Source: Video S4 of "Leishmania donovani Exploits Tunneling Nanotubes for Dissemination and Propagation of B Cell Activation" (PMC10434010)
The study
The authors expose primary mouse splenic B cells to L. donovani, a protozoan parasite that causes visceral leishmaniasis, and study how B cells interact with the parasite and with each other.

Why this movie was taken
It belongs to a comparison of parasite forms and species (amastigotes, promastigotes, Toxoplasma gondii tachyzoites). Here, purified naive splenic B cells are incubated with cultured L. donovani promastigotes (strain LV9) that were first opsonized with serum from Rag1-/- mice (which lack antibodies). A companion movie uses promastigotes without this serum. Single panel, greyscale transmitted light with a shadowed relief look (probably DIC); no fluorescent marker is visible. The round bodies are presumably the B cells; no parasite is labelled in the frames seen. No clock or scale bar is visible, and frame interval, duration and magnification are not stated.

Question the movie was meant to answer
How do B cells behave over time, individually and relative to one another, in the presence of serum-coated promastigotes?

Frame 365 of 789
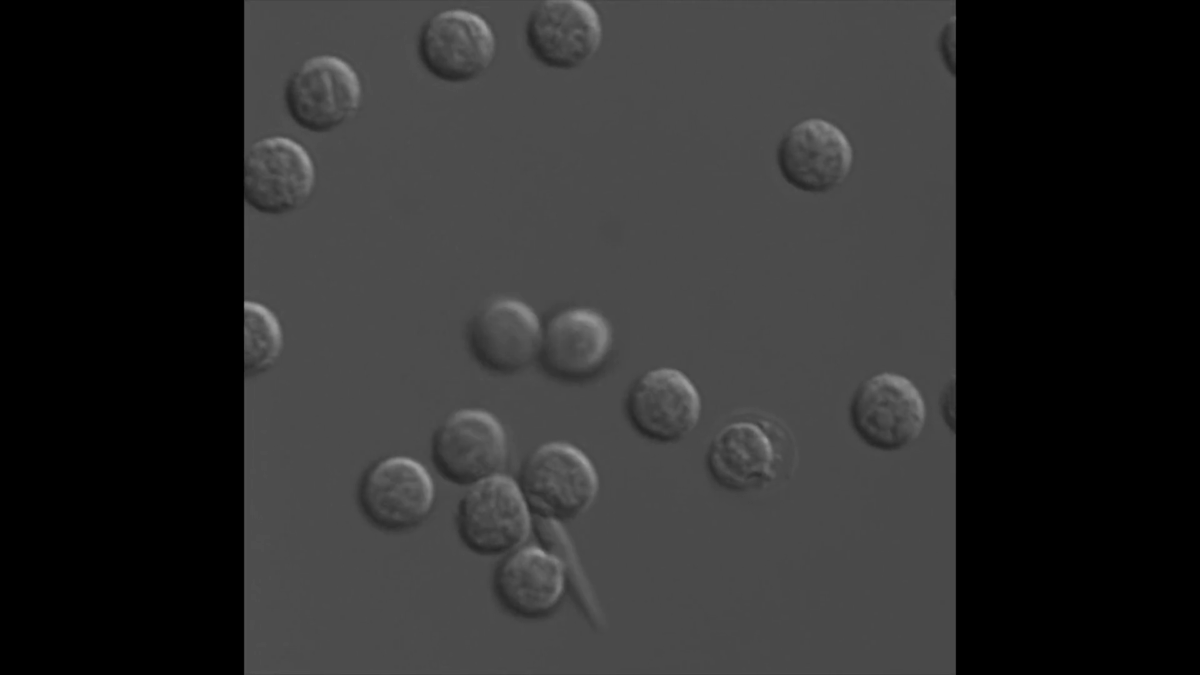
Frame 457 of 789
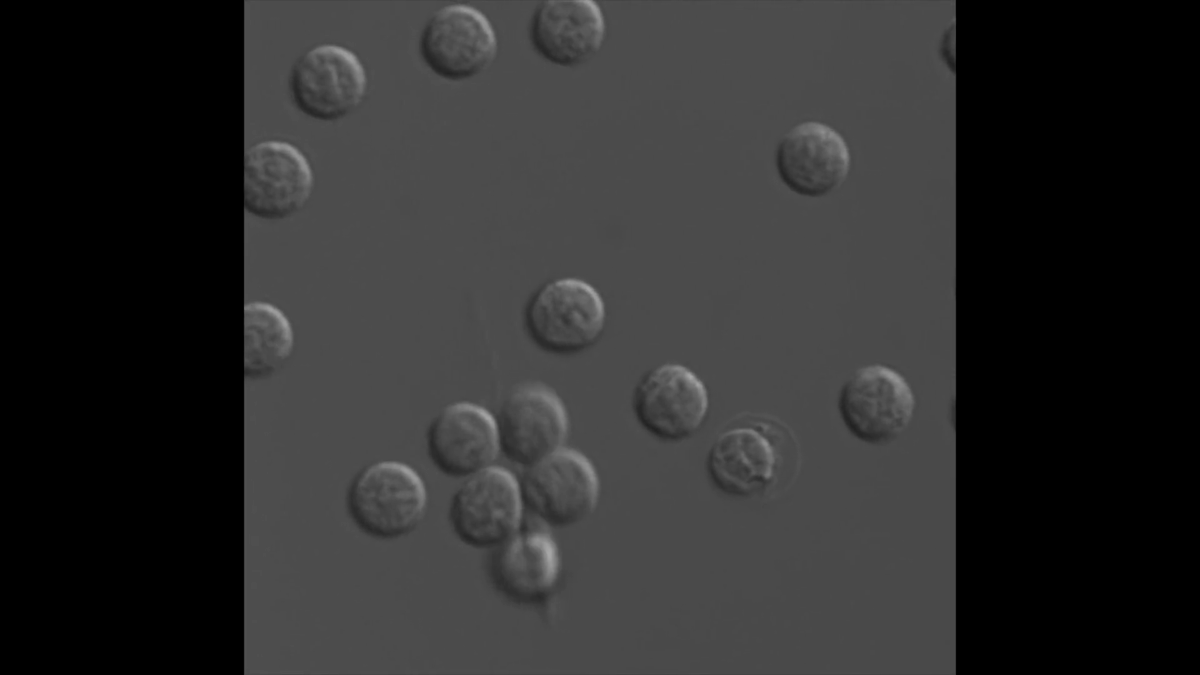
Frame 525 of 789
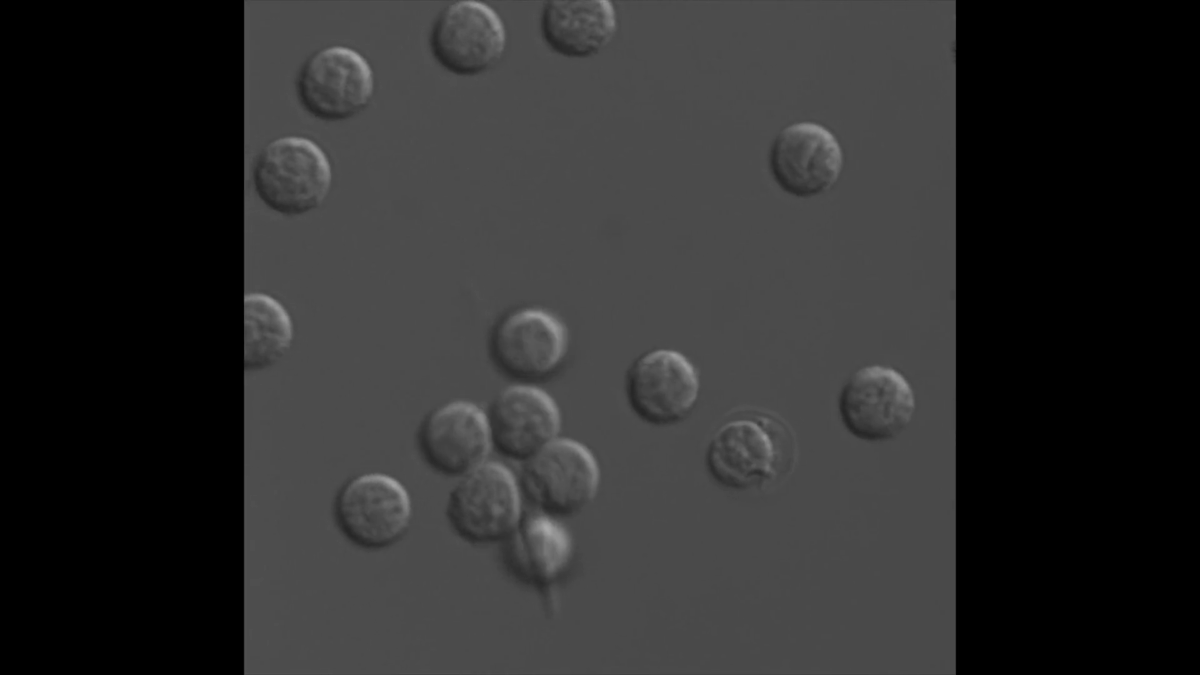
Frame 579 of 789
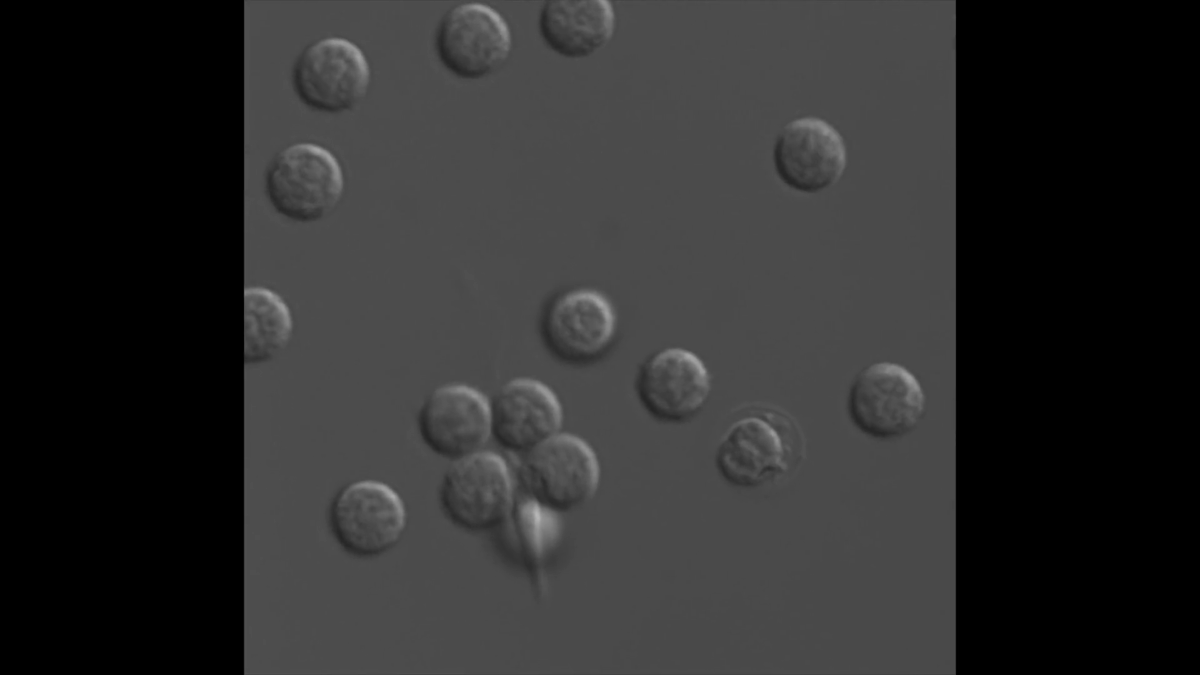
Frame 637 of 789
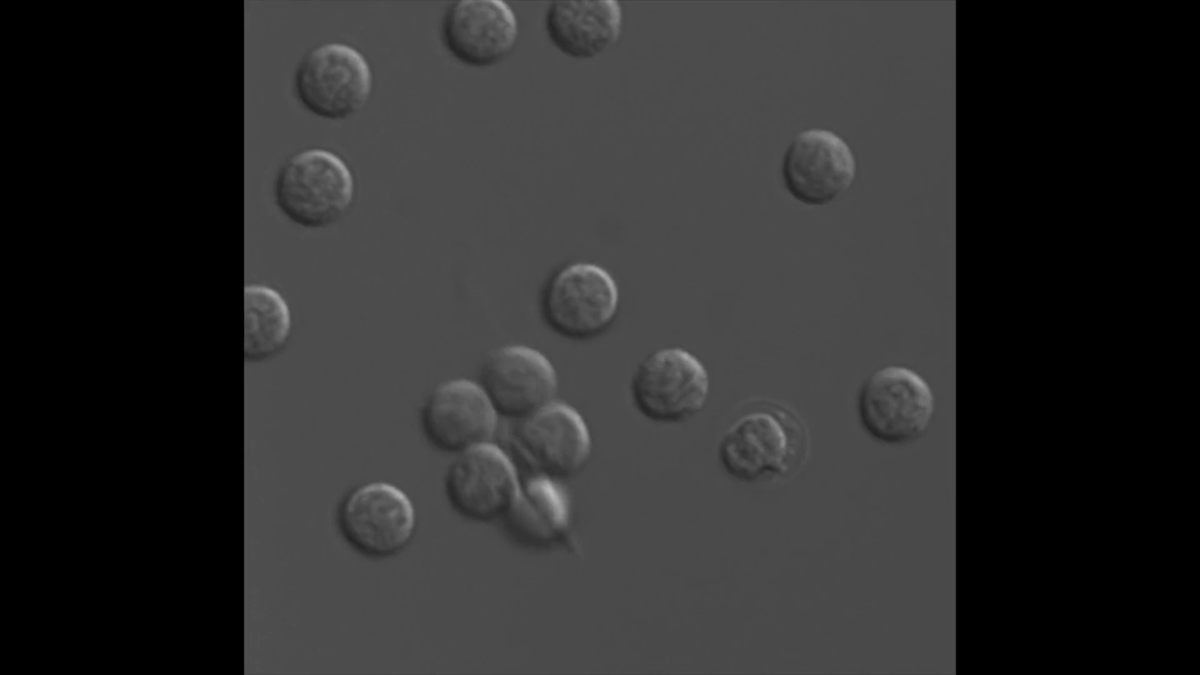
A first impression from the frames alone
The presumed flagellum holds nearly the same pose for a long time, with a free tip, while five B cells sit around its base. Seen: in 427, 450, 457, 472, 495, 539, 584 and 607 the filament is a thin, gently curved line with a similar direction, and the cluster barely moves; before and after, cells are swung widely. Established: a beating flagellum should usually blur or change pose between frames. Inference: the flagellum is arrested or beating very weakly, although no B cell hangs on its visible tip. This argues against tip load as the cause and raises the possibility that cells clamp the base, or that the parasite enters a reversible resting state. It sharpens the notes' general 'quiet phase'.

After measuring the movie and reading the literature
A parasite's flagellum quietens among attached B cells
In one Leishmania parasite carrying B cells, the presumed flagellum holds nearly the same line in two bouts separated by a changed, faint shape, and the cluster later swings again with flanking B cells still attached, so their presence alone does not account for the quiet.

One promastigote in one movie drags B cells about, then quietens. The first reader saw its presumed flagellum in one pose from about 382 to 629, with a free tip, and suggested a clamped base or a resting state. What cannot be tested comes first: there is no free opsonised parasite, bead control, clock or high-speed record, so cause stays open.

The held pose is real but shorter. About one file frame in three is new. The filament was detected in 58 of 68 distinct images between 412 and 624. It keeps its line at 412-500 (28 of 28 images) and 590-624 (11 of 11), but at 547-590 the tip bends over, the middle fades and the shape changes. That is two bouts, not one arrest. Cluster motion falls from 3.4-4.6 to roughly 1.8-2.5 while free cells keep jittering. Longer quiet runs follow at 675-719 and 729-787, so the window is not unique.

I tested the tracing with injected lines. A beat of 8 pixels or more would have scattered or erased the line, but a blurred beat of 2-4 pixels would have looked still. Strong beating in the image plane is therefore unlikely in the clear bouts; complete arrest is not shown. Leishmania normally beats at 20-25 or about 5 Hz. The frame interval, perhaps 0.1-0.3 s, is inferred from cell jitter and an assumed pixel size.

The filament is probably the flagellum, as it leaves opposite the tapered end of the body, but B cells can also make free-ended protrusions and nothing is labelled. No B cell is on its visible tip, so tip load is not supported for these bouts. Two cells dock beside its base just as motion falls, which favours a clamp; yet the filament changes shape at 547-590 and the cluster swings at 657-669 with flanking cells still there. A permanent rigid clamp is excluded; partial restraint is not.

In Video S5, one other parasite/B cell complex also alternates between quiet and motion. The parasite there that I first took as unbound touches B cells and is withdrawn as a control.

The paper reports clustering but, in what I searched, no flagellar behaviour. Free wild-type Leishmania already show interrupted beats and slow aperiodic motion. What remains new is one example in a new setting, so interest is low. High-speed imaging with bound-cell counts and free and bead-bound controls would decide.

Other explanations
1. B cells restrain the flagellum base, about 15%. For: 1 of 1 quiet onset follows docking of two cells beside the proximal filament (363-391); later quiet runs also have cells attached. Against: shape change at 547-590 and swinging at 657-669 with flanking cells still there, so a permanent rigid clamp is out; partial restraint untested.
2. Small or out-of-plane beat, about 12%. For: injected 2-4 px blurred beats pass as still; cells go out of focus. Against: full-length filament in successive images at 481-497, low cluster motion.
3. B cell membrane strand (TNT-like), about 8%. For: the paper reports them here, and S1 shows free-ended B cell protrusions. Against: those in S1 are curved and bulbous; this one lies opposite the parasite's taper and swings with it. No tubulin or actin label, so identity is untested.
4. Complement damage, about 5%. For: slender motile forms are rare after human serum. Against: strong motion before and after.
5. Frozen or repeated frames: excluded.
6. Tip load: not supported for these two bouts; earlier times untested.

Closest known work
Nearest: PMC12637542 (opened, passages; preprint). Unloaded parental Leishmania: 80% continuous or briefly interrupted tip-to-base beat, 7% base-to-tip, 5% switching, most of the rest slow aperiodic motion, in 0.5 s videos. Same: interrupted and slow flagellar motion without B cells. Left as new: only the setting, one opsonised promastigote holding B cells, and probably a longer time.
PMC7595685 (opened, passages): 20-25 Hz and about 5 Hz beats; waves stall and reverse at a switch. No load.
PMC8238501 (opened, passages): metacyclic L. mexicana essentially stationary during tumbles; free cells.
PMC3499580 (opened, passages): trypanosomes pause, reverse beat, and move when covered in beads; other genus.
PMC2903471 (opened, passages): human B cells bind opsonised promastigotes without internalising them; no flagellar movement.
PMC11148470 (abstract only): mechanically immobilised Leishmania flagella; different question.

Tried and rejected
Unconstrained tracing followed a cell halo; discarded. The S5 parasite I first called free of B cells is withdrawn as a control: better crops show its front end and a faint line reaching the B cell group. It had steady runs (207-285, 26 images; 429-549, 39 images), but only body steadiness, not pose, is measured. S2 as a motility control: too crowded, sparse. Duplicate frames as the cause: rejected. My first wording 'slow bending' at 547-590 is softened: blurred beating gives the same low score. Searches found no report of leukocyte-induced flagellar arrest in Leishmania, on titles and abstracts only.

